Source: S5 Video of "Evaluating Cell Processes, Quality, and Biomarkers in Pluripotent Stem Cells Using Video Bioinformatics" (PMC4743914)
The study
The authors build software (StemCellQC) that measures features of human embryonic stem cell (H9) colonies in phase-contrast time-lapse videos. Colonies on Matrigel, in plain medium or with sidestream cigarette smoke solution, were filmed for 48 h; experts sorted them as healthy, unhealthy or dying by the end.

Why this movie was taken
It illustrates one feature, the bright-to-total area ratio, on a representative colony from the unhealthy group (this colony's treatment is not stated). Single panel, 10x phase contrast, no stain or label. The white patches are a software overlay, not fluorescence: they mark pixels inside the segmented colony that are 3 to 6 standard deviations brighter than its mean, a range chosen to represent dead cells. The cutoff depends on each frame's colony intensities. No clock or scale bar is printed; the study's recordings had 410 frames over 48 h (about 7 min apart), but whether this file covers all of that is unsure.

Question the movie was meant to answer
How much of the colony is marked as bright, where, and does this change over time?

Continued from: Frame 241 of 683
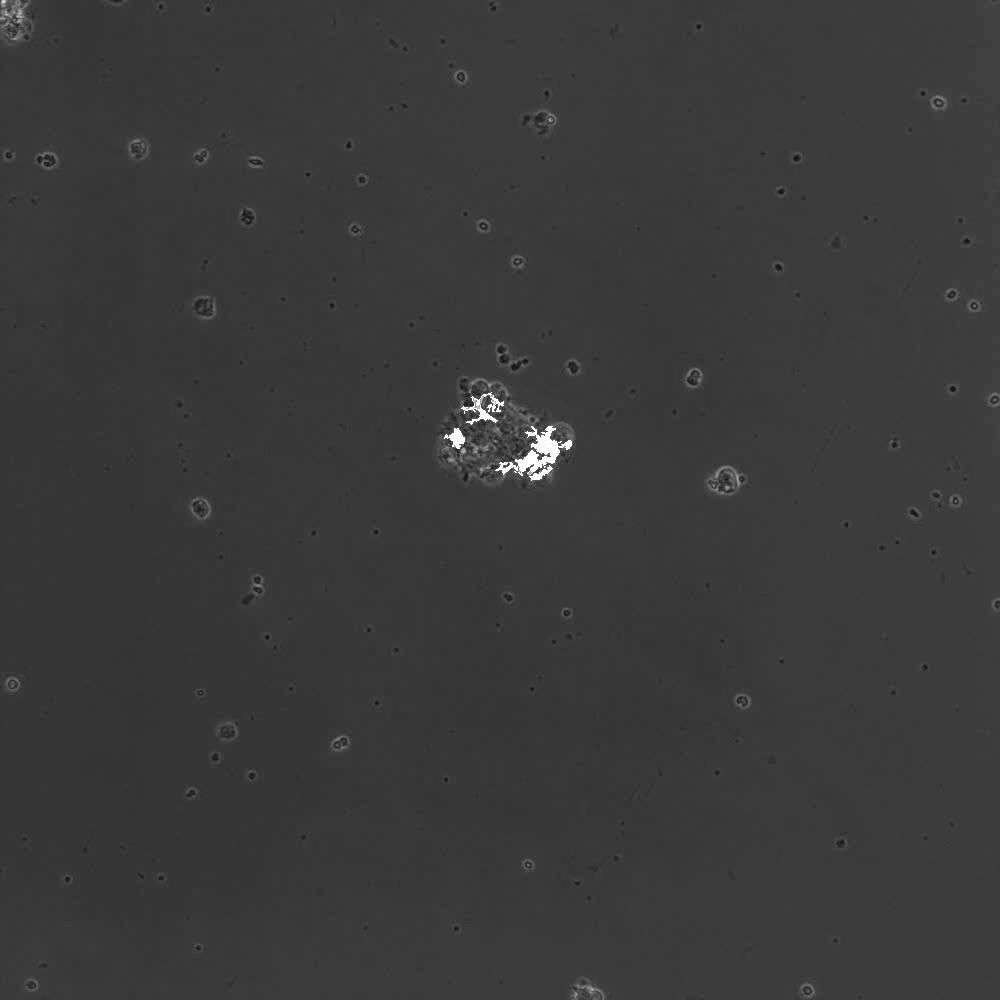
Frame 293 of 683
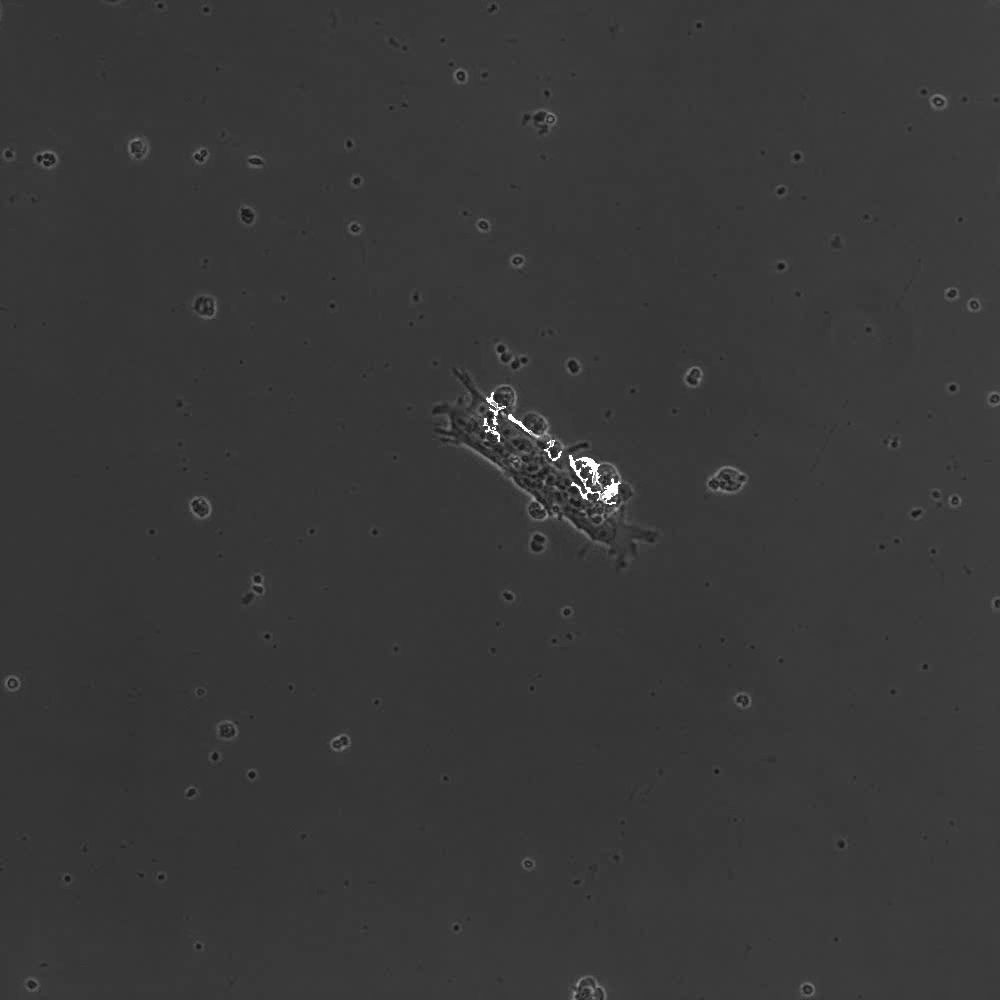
The colony reverses its compaction and re-spreads into a long, two-ended sheet, so its adhesion and protrusion machinery still works. Spikes first appear at both ends. One long spike on the far flank soon retracts, while the end spikes grow into broad, forked processes, probably actin-driven and anchored by new matrix adhesions. The flank between them becomes smooth and taut, consistent with actomyosin pulling against both anchors. My earlier view that contraction outpaces lasting adhesion was too general.

Round bodies are now lined up along the opposite flank. Several have granular contents, which favours rounded cells over simple blebs, though not proof of death. Late on, a separate round body appears beside the taut flank, perhaps shed.

The marked area shrinks from patches to thin lines and arcs along the rounded flank, while the flattened core is unmarked. This supports reversible thickness as a major source, with halos around round cells supplying much of what remains. The isolated cluster lengthens slightly but does not re-spread.

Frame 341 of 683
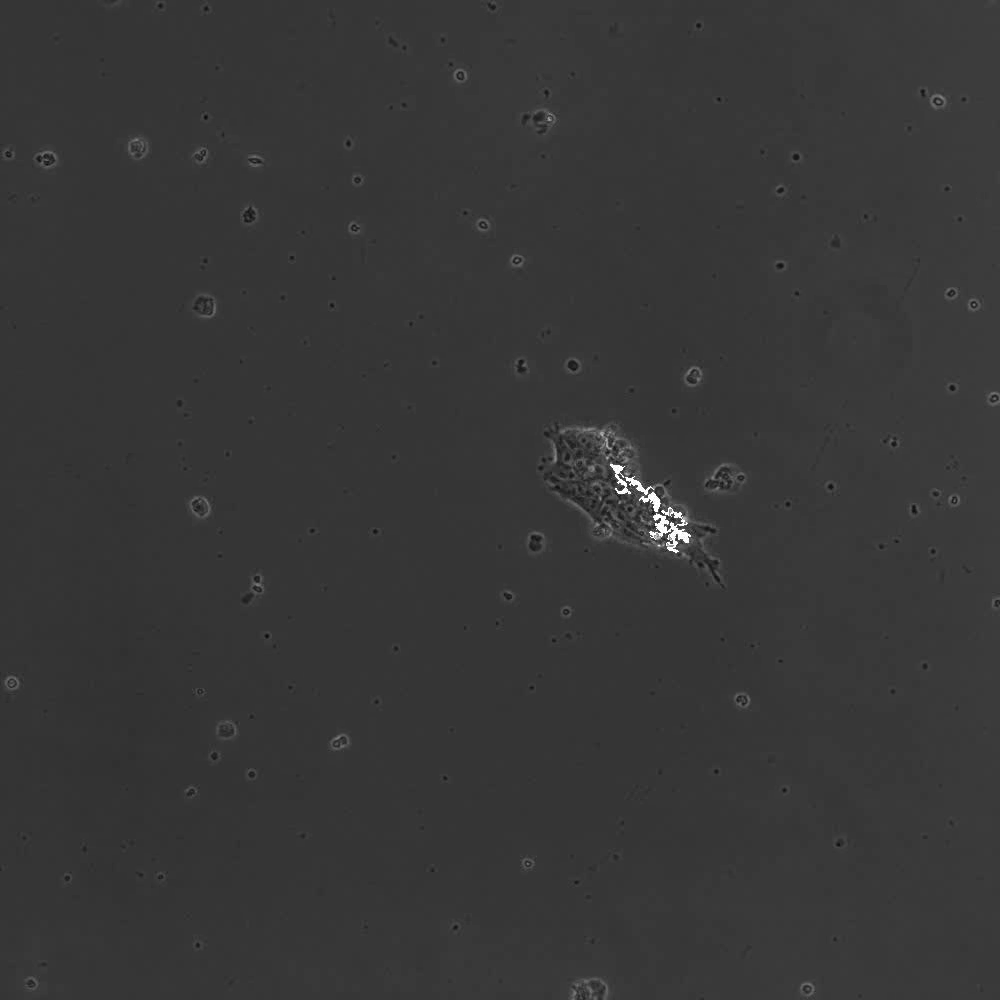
The colony turns its two-ended stretch into directional movement, probably because adhesions at one end fail while the other keeps its grip. The end away from the isolated cluster first extends long spikes that reach small round bodies. It then loses its side spike, draws in and becomes a broad rear with an inwardly curved edge between two corners. The opposite end narrows, sends out fresh spikes and leads the shorter, wider colony forward. The cells stay joined, so contraction is probably pulling the rear along through intact junctions.

One round body on the taut flank travels with the colony, so it is attached, while the separate one stays behind. Several bodies near the old end disappear from their places, and specks now sit on the rear corners, so some were probably picked up.

The marked area stays along the rounded flank, increasingly concentrated toward the leading end, without sustained spread through the core. Round bodies there become less distinct, perhaps flattening or being drawn over the sheet; death remains unproven. The isolated cluster still does not re-spread.

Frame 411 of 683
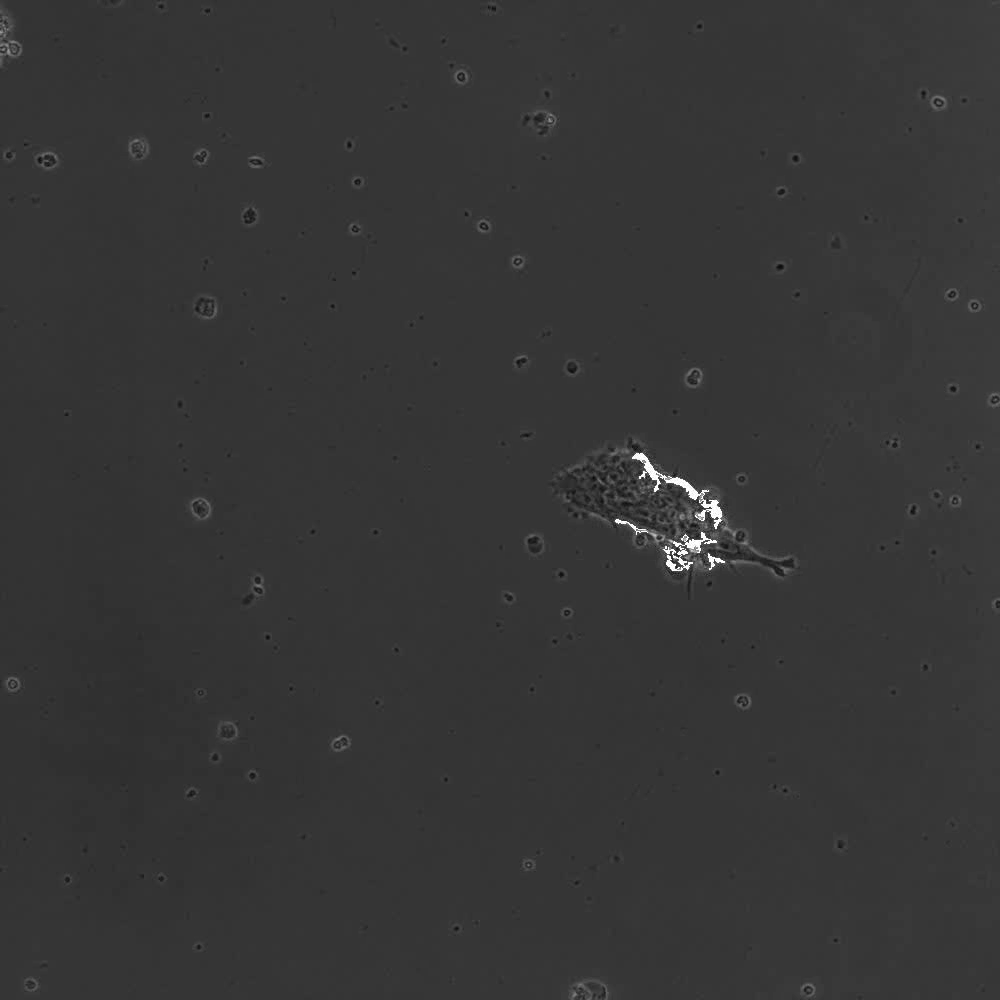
The colony captures the isolated cluster, then reaches out with a single strong process. Its leading side swings against the cluster early, and soon the cluster is no longer separate: round bodies bulge from the colony's flank there, while one small body stays behind. Probably E-cadherin contacts joined them, though a cluster merely stuck to the margin would look similar.

The short leading spikes next draw in, and one process grows long and thick with a forked tip, probably pushed by actin and gripping new matrix. The rear pulls out into spikes, straightens between two corners, then becomes a ragged point. The body advances only a little, so the whole-colony movement I described earlier has not been sustained; the colony mostly stretches.

The marked area is largest, about an eighth of the colony, among its own crowded leading cells before the cluster is reached. It then falls to about 3% as the cluster is taken in, fluctuates, and splits along both flanks around round bodies at the process base; core and process stay unmarked. A few marks appear among the captured bodies, which now count in the ratio, but the capture does not raise the total. No clear death is visible.

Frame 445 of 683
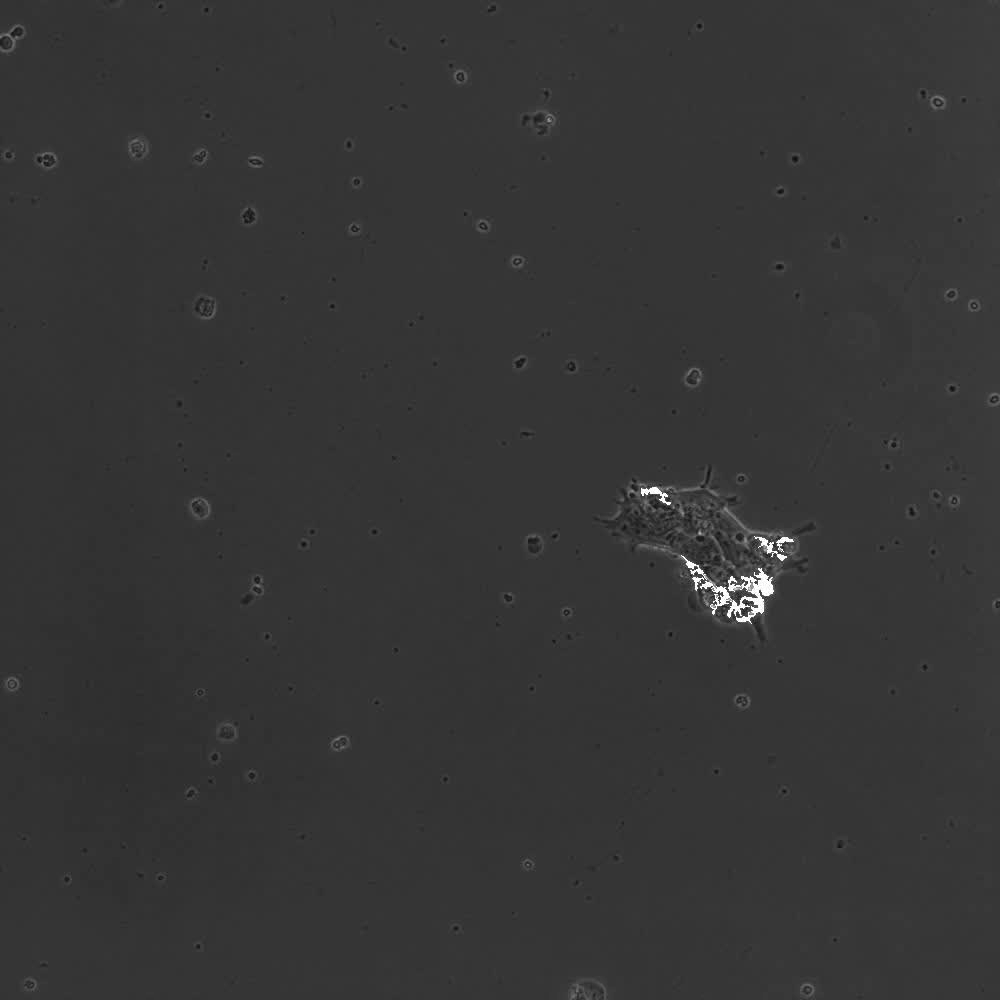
The colony gives up its long process and then advances on a broader front. It first stretches between both ends: the process base widens and the tip forks, while the rear sends out long spikes. The process then pulls back almost at once into a blunt, spiky front, and the rear draws in soon after. Probably the tip's new adhesions failed under actomyosin tension, so the colony recoils instead of being hauled up to the site it had reached. A new spike next opens to one side of the old direction, and the body moves part of the way forward behind that front. It has now clearly advanced, so my last note was too quick to call this mere stretching, but the long process itself did not hold long enough to carry it. New spikes at both ends show that protrusion continues.

Round bodies on both flanks near the front travel with the colony, so they are attached, whether by junctions or simple sticking. The marked area shrinks to small flank patches of 2-4%, then grows to about a tenth around these bodies as the colony compacts, ending mostly on one flank with a small rear patch. Many marks trace curved cell edges, favouring crowding and rounding; death remains possible but unproven.

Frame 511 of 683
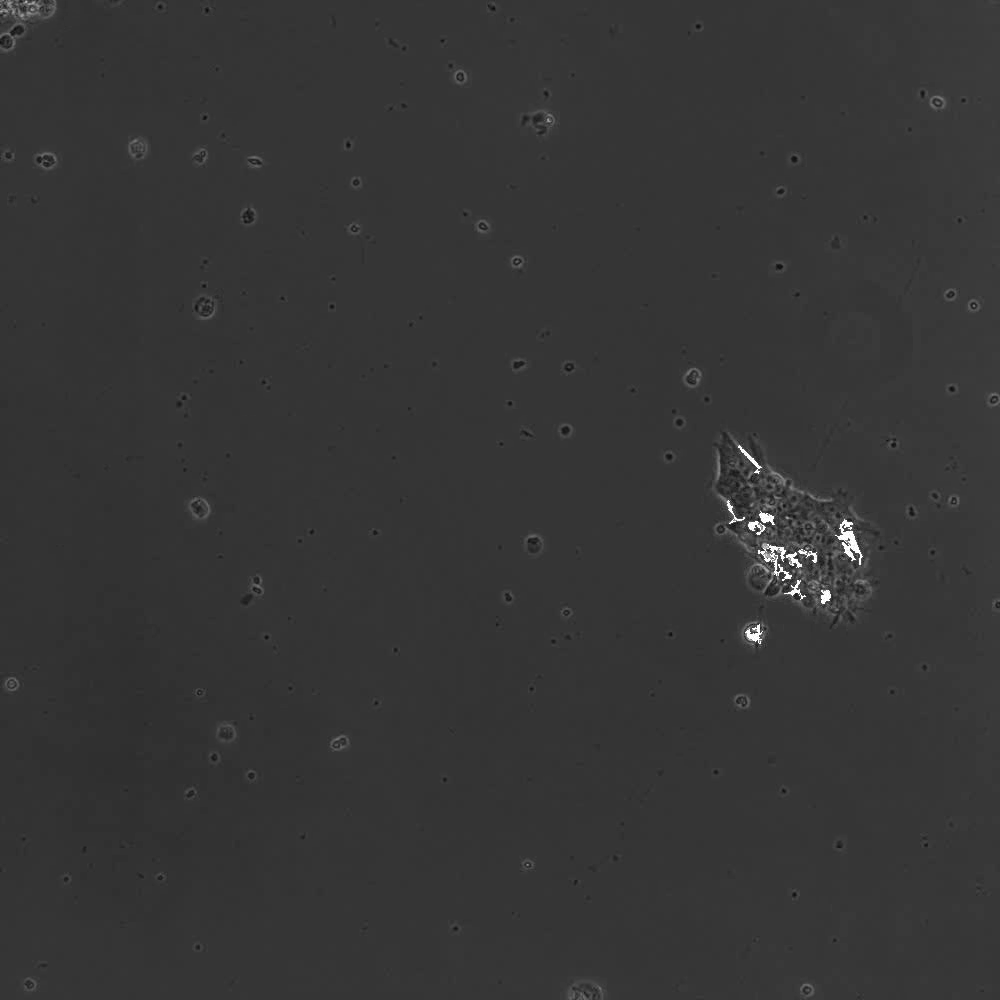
The colony keeps advancing as a joined sheet and leaves behind its clearest single rounded cell so far. It stretches between both ends, then the rear draws in and the body broadens over new ground, ending with a pointed rear and a taut flank. Spikes come and go around the rim, so adhesions are probably still turning over under contraction.

A granular round body at the leading tip stays in place as that margin pulls back, and remains phase-bright, with a thin strand, probably a retraction fibre, still seeming to link it to the colony. Loss of close contact and rounding fit a dying cell, but the tether means it is not fully released, and a viable cell could look similar. Its mark switches on and off from frame to frame while it looks much the same, probably because the software's outline sometimes includes it and sometimes does not.

Earlier, several small round bodies come free along one side of the rear and stay there or drift as the sheet draws away. A marked round body at the rear margin loses its mark as the sheet moves past, while patches scatter around rounded cells on the lower flank and into the core. A thin line on the taut rear edge is probably an edge effect. Overall, the marked area does not build steadily, ranging from about 1% to a tenth.

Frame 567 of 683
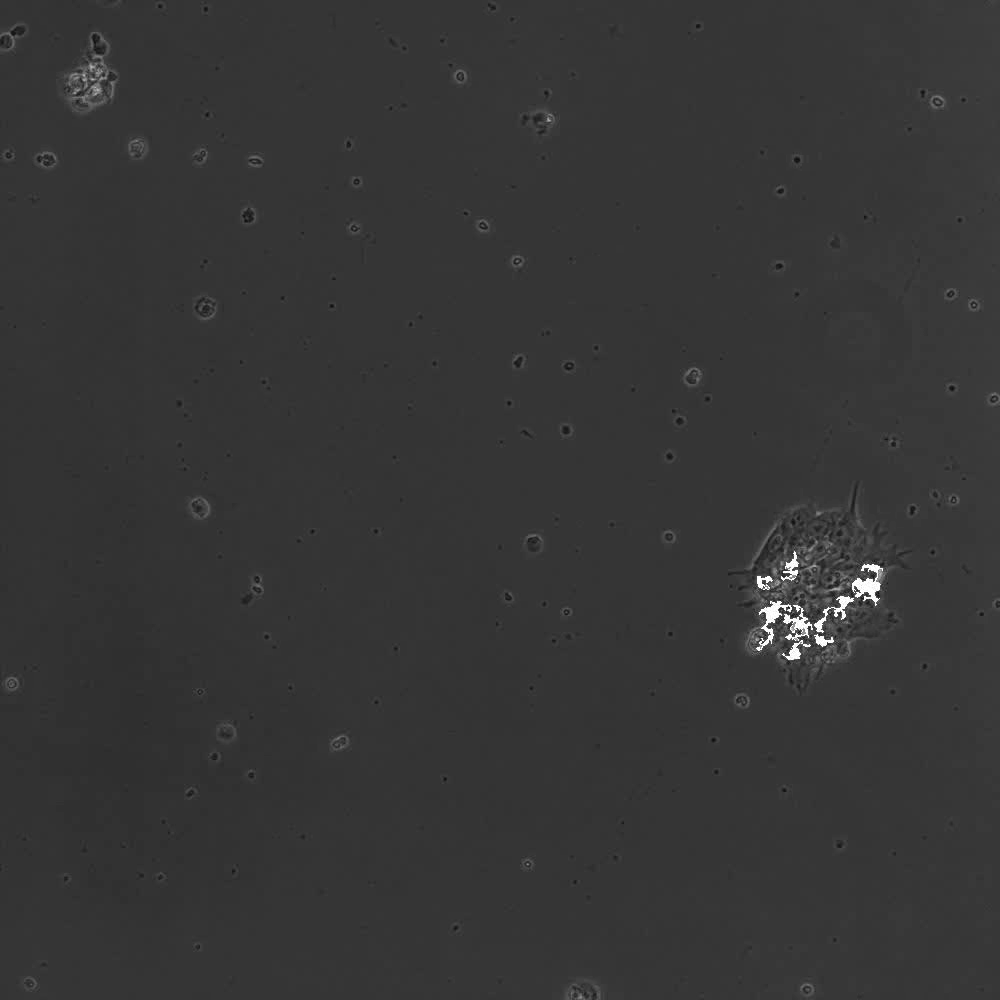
The colony draws in its rear and spreads into a broad, rounded sheet over new ground, still joined and moving as one. A long spike at the front grows and then retracts without pulling the body after it. The rear lobe shortens, briefly forms taut corners and ends smooth, while spikes and a thin, fan-like margin open at the front. Adhesions are probably still turning over under contraction, with actin pushing new edges outward.

The tethered round cell becomes oval and granular but stays phase-bright and in place, while its mark keeps switching on and off. The advancing colony then reaches it, and it ends at the margin partly marked. Its separation was therefore temporary, though whether it rejoined by junctions or merely stuck is unclear, and its viability is unknown. Another small round body comes free near the rear and stays behind.

The marked patches gather among crowded, rounded cells in the front half, ending somewhat larger, at about a tenth, while the flatter rear stays unmarked. Crowding explains this as well as death does. The distant granular cluster moves fully into the field, still cohesive.

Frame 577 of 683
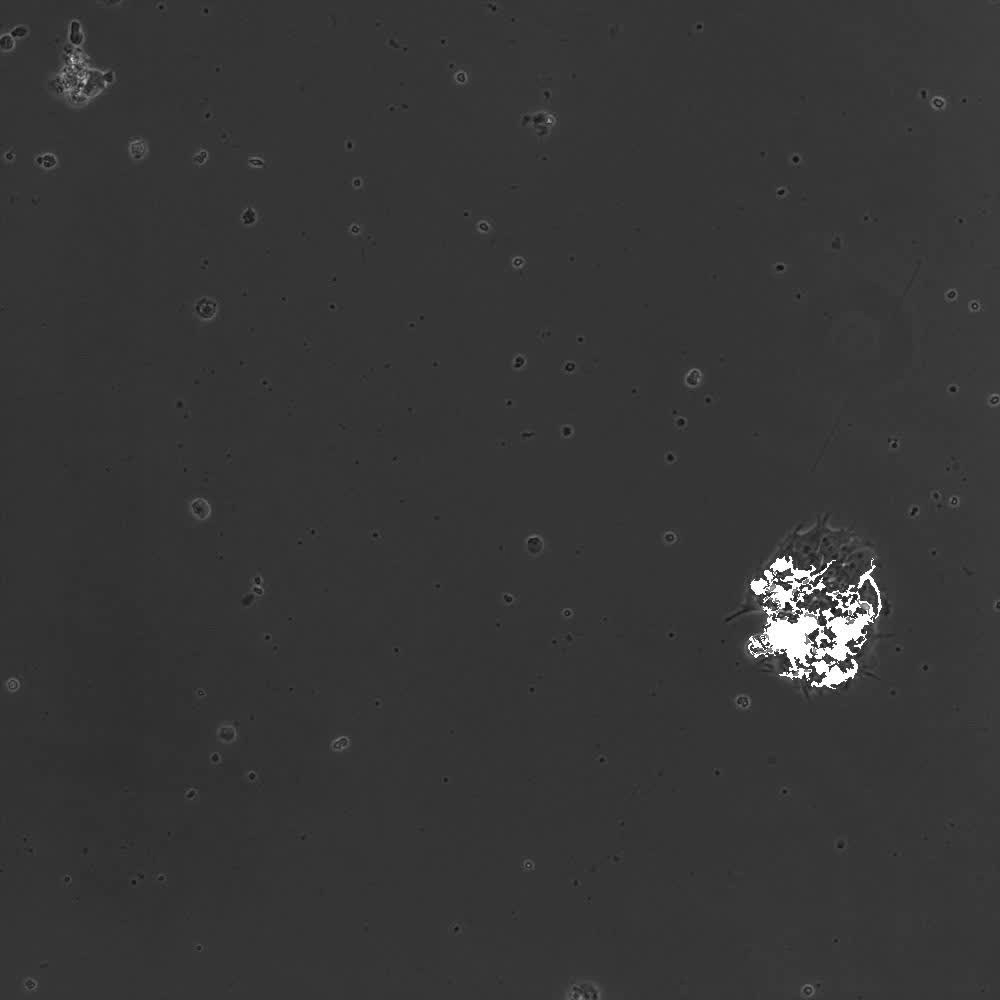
The colony trims its protrusions and becomes rounder without really compacting: its footprint falls by less than a tenth. Its long rear spike and the front fan draw in first. A thick, forked process then grows from one flank, shortens to a single spike with a taut edge beside it, and is gone by the end, probably because its new adhesions gave way to actomyosin pulling. A thin process on the opposite flank remains. The sheet stays joined and advances only slightly.

The marked area jumps early to about a fifth, falls back while the forked process is out, then surges at the end into a near-continuous mass over the front half, covering just under a third of the colony. The flatter rear remains unmarked. At least part of the newly covered tissue was of ordinary brightness just before, and the colony's size hardly changes, so a lower cutoff or a filled-in outline probably makes much of the surge; it is neither a wave of death nor good evidence of piling up. No new shedding is clear, and the returned cell stays at the margin, partly marked.

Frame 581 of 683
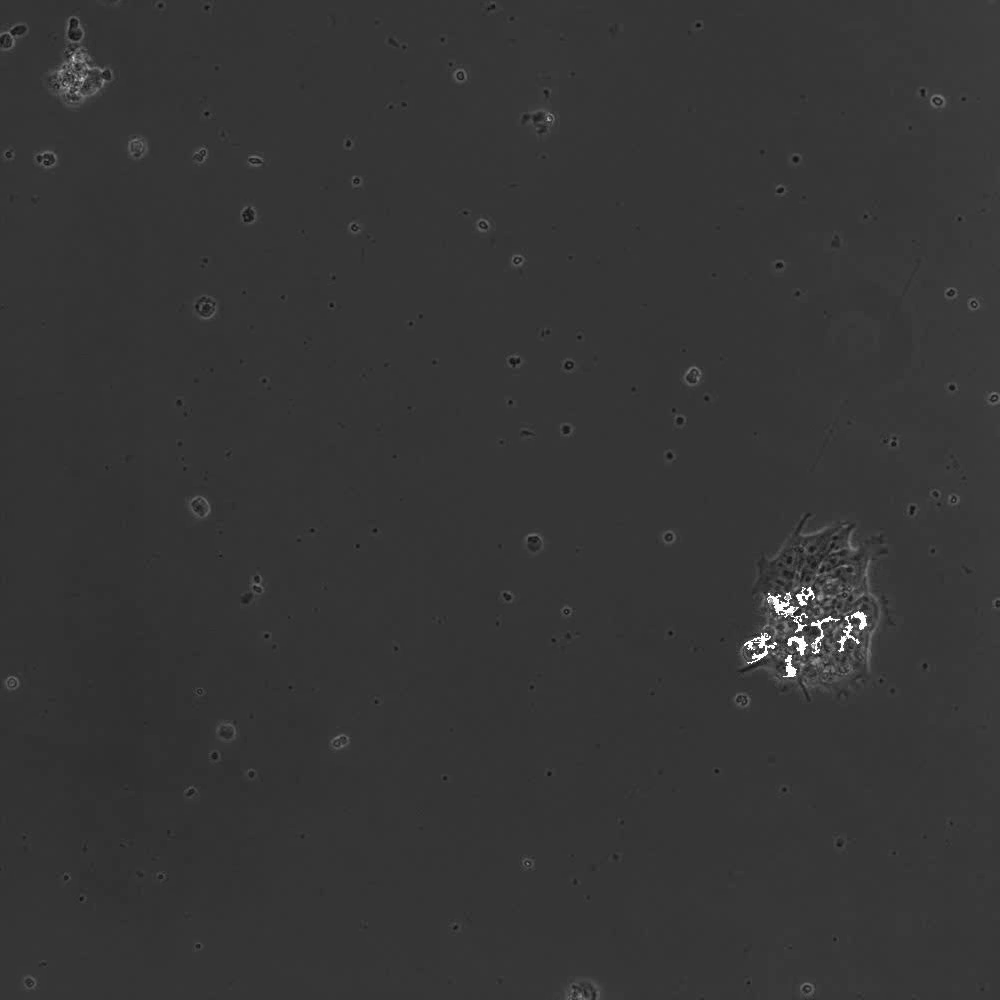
The colony reshapes its rear while its overall footprint and position stay almost unchanged. The rounded rear pulls out into spiky corners with inwardly curved edges between them, consistent with new adhesions resisting actomyosin tension. Cells there show dark spots, probably nuclei or nucleoli, as expected where the sheet is thin. At the front, long spikes appear and mostly shorten again, while the thin side process withdraws and one flank straightens under tension. The sheet stays joined.

The marked area falls at once to about an eighth, then breaks into smaller patches and curved outlines covering under a tenth of the colony. The uncovered front is granular and crowded but continuous, with no shedding and no spreading large enough to explain the loss. A roughly fourfold drop at constant footprint points to a shifting cutoff or outline, although some dying cells could remain among the rounded ones. The returned cell becomes almost fully marked, then mainly outlined, while staying at the margin, so its mark changes without any clear change in its fate.

